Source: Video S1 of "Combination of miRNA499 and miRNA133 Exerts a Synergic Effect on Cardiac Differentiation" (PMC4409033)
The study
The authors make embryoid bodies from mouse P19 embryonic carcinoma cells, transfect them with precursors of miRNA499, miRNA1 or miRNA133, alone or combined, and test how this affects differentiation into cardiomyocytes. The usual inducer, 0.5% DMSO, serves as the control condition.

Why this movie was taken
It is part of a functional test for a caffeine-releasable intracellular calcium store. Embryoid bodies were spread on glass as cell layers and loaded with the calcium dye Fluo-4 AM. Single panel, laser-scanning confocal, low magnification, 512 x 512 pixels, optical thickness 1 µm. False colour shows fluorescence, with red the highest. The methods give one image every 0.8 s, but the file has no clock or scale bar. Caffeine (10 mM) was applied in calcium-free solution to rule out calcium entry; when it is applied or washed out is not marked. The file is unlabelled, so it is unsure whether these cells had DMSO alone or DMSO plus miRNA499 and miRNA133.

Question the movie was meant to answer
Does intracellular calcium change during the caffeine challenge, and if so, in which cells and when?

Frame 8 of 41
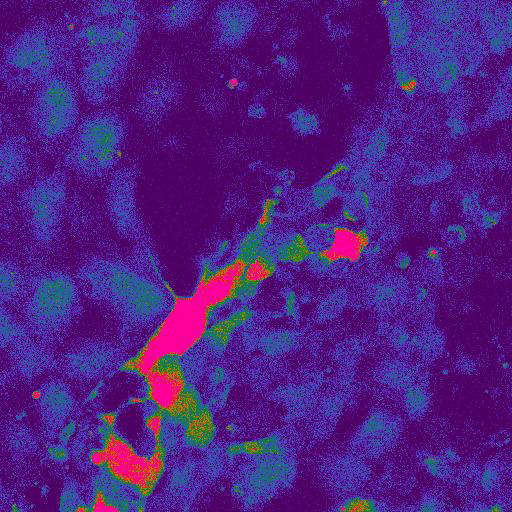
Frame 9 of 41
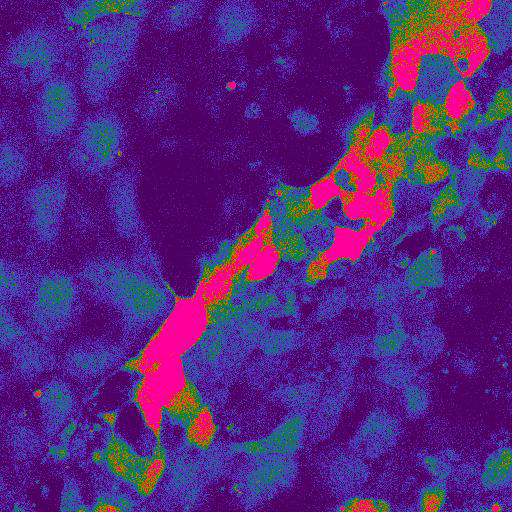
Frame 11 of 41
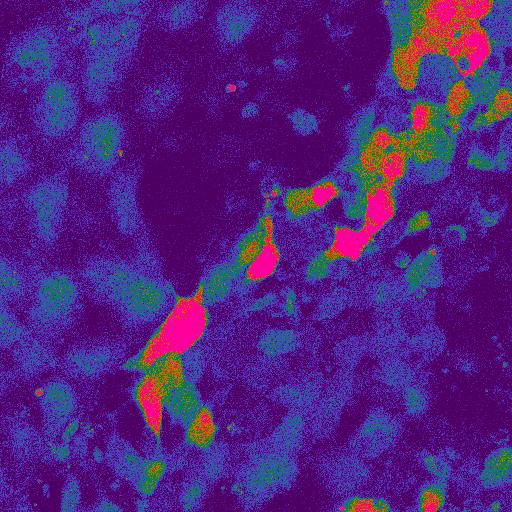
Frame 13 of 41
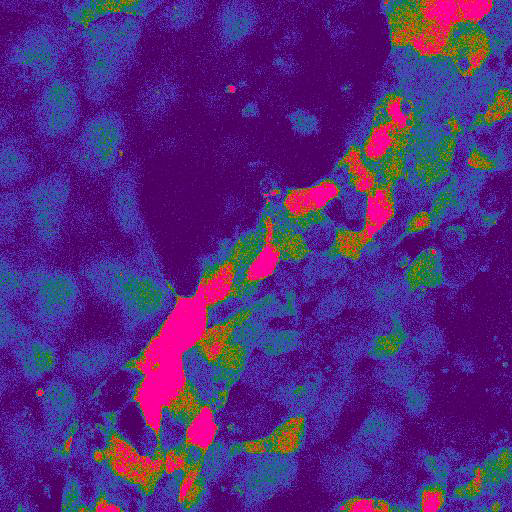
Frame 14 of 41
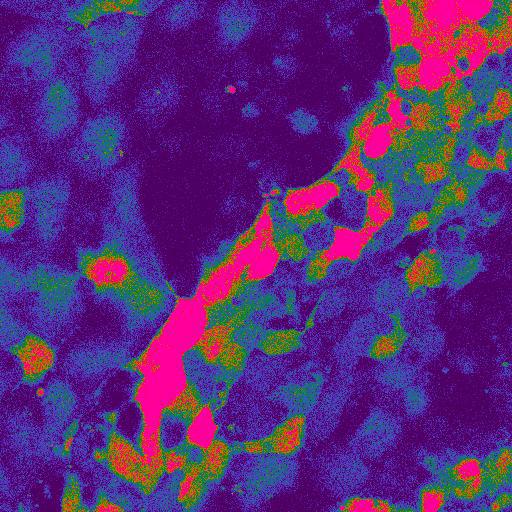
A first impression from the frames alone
The strip releases calcium twice in roughly the same order, about 4 to 5 frames apart. Seen: the smaller-gap cell peaks in frame 8 and rises again in frame 12. The chain saturates in frames 8-9 and again in 13. The dense sheet rises in frame 9, partly fades, and fills again in 13-14. The notes treat second rises as cell-by-cell asynchrony, but the repeated order and similar interval (nominally 3-4 s) could mean one excitable strip fires twice as a unit. Inference: a coupled calcium oscillator, or store-refill timing common to these cells. Rivals: separate cells across the gap and at the layer's far side also rise in frames 13-14, so a second step in caffeine could time the event. Top-to-bottom line scanning could also mimic part of the order both times, if the scan ran that way.

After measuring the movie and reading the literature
Caffeine-treated cell strip releases calcium twice
In one movie, a strip of stem-cell-derived heart-like cells releases calcium twice about four seconds apart after a fluid disturbance, but most of the repeated cell order comes from the microscope's line-by-line scan, and the second release comes just as the rest of the layer starts to respond.

The tests that would settle the cause (tracer, flow-only switch, SERCA or gap-junction block) cannot be run on this single movie. What follows is timing only.

Cells of the strip beside the gap do release calcium twice. In 141 of 181 early patches calcium rises at frames 8-9, falls to a median 19% of the peak, and rises again to about the same height; none of the 141 rises a third time. The other 40 do not meet the criterion. The count is 95 to 158 under stricter or looser thresholds, and only 16 of 386 late-responding patches re-rise after their own peak. Raw colour agrees. The interval is 4.8 frames, nominally 3.8 s.

Most of the 'same order' is scanning. A jolt in frame 7 displaces left-edge rows below about 220 and reaches the rows above only in frame 8, so the scan runs downward. With scan time added, one instant fits 103 of 117 first onsets, against 68 without or with reversed scan. Synchronous events scanned this way would show an order correlation of 0.92-1.0; observed is 0.72 raw and 0.40 corrected. That remainder counts against a pure scan account: it exceeds autocorrelated nulls and estimator bias. It is weak, and cell-specific sensitivity or rise speed would explain it as well as coupling.

The first release follows the jolt by about one frame, so the jolt is probably the solution switch (inferred). The second has no jolt, and comes as the rest begins: beyond 30 px from early patches, 3 start at frames 8-9, none at 10-12, 5 at 13 and 28 at 14, on both sides of the gap. Five of nine small groups outside the main strip share the double timing; four do so weakly or not at all. The second release is looser than the first.

I favour repeated release from an incompletely emptied store (about 45%), then two successive stimuli (about 35%), then a coupled oscillator (about 15%). The larger jolt at frame 28 lifts only 1 of 141 double-risers, which weakens a purely mechanical trigger, although stores may have been empty by then. The equal second peak under 10 mM caffeine weakens the store reading.

The paper scores percent active pixels, but Fig. S4B plots one of three cells with two peaks about 7 s apart, uncommented in the passages read. Carp retinal cells do the same in 7 of 12 cases at longer spacing, and synchronised caffeine-promoted release is known in trabeculae. What is left as new is the shared timing across one field: a new case of a known kind.

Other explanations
(1) Two stimuli in sequence, about 35%: the jolt or first new solution triggers the strip, then rising caffeine triggers everything. FOR: first rise follows the jolt by about one frame; the second (half-rise about frame 13.3) comes as the rest starts: of patches >30 px from early ones 3 start at frames 8-9, none at 10-12, 5 at 13, 28 at 14, on both sides of the gap. AGAINST: left-edge displacement has decayed by frames 12-13 with no new jolt, though a smooth rise makes none; the larger jolt at frame 28 lifts only 1 of 141 double-risers by >0.1, though 27 patches in the whole field step up by >0.08 and 116 step down there, which moving bright cells could cause. 
(2) Coupled strip oscillator, about 15%: FOR: near-synchronous first onset; residual order correlation. AGAINST: looser second event, no third, no activity in frames 1-7. Five of nine small groups outside the main strip clearly dip and re-rise (islands 1, 3, 4, 6, 10), while 8 and 9 hold a plateau and 5 and 7 barely dip, so a shared stimulus without coupling is possible but not uniform; hidden connections are not excluded. 
(3) Focus/motion artefact, <3%: displaced strip patches in frame 7 changed only -0.018 to +0.014 (5-95%); never-responding patches (166) stayed flat. 
(4) Scan artefact: most of the ORDER, not the rises and not the residual 0.40.

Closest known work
Nearest, PMC4409033 (source, opened, passages; Fig. S4B viewed): same cells and protocol, one of three plotted cells double-peaks; no population timing. 
PMC4053414 (opened, passages): 10 mM caffeine in calcium-free Ringer, two transients in 7 of 12 carp retinal horizontal cells; differs in cell type, about 26 s spacing and smaller second peak. 
PMC6062622 (opened, passages): neighbouring rat trabecula myocytes synchronise spontaneous store release in 0.5 mM caffeine plus isoproterenol; differs in paced adult muscle and sub-second timing. 
PMC3069979 (opened, passages): caffeine puffs release store calcium in hiPSC cardiomyocytes; no double release in passages read. 
PMC7434870: search opening only. 
Left as new: in one field, the shared timing of two near-equal releases across many neighbouring cells.

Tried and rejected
Focus/motion artefact for the rises: rejected. Whole-frame and tile registrations (parts of 11, 12) are unreliable where brightness changes; only left-edge bands and steady cells were used. Reverse or absent scan: fits worse. Travelling wave: after correction a plane explains about 20-23% of onset variance; no speed claimed. Residual order as pure autocorrelation or estimator bias: rejected by a check, against my first expectation. Third rise: 0 of 141. Abrupt switch at frames 11-13: no jolt, while the same measure finds those at 7-8 and 28. First segmentation failed on a software argument.

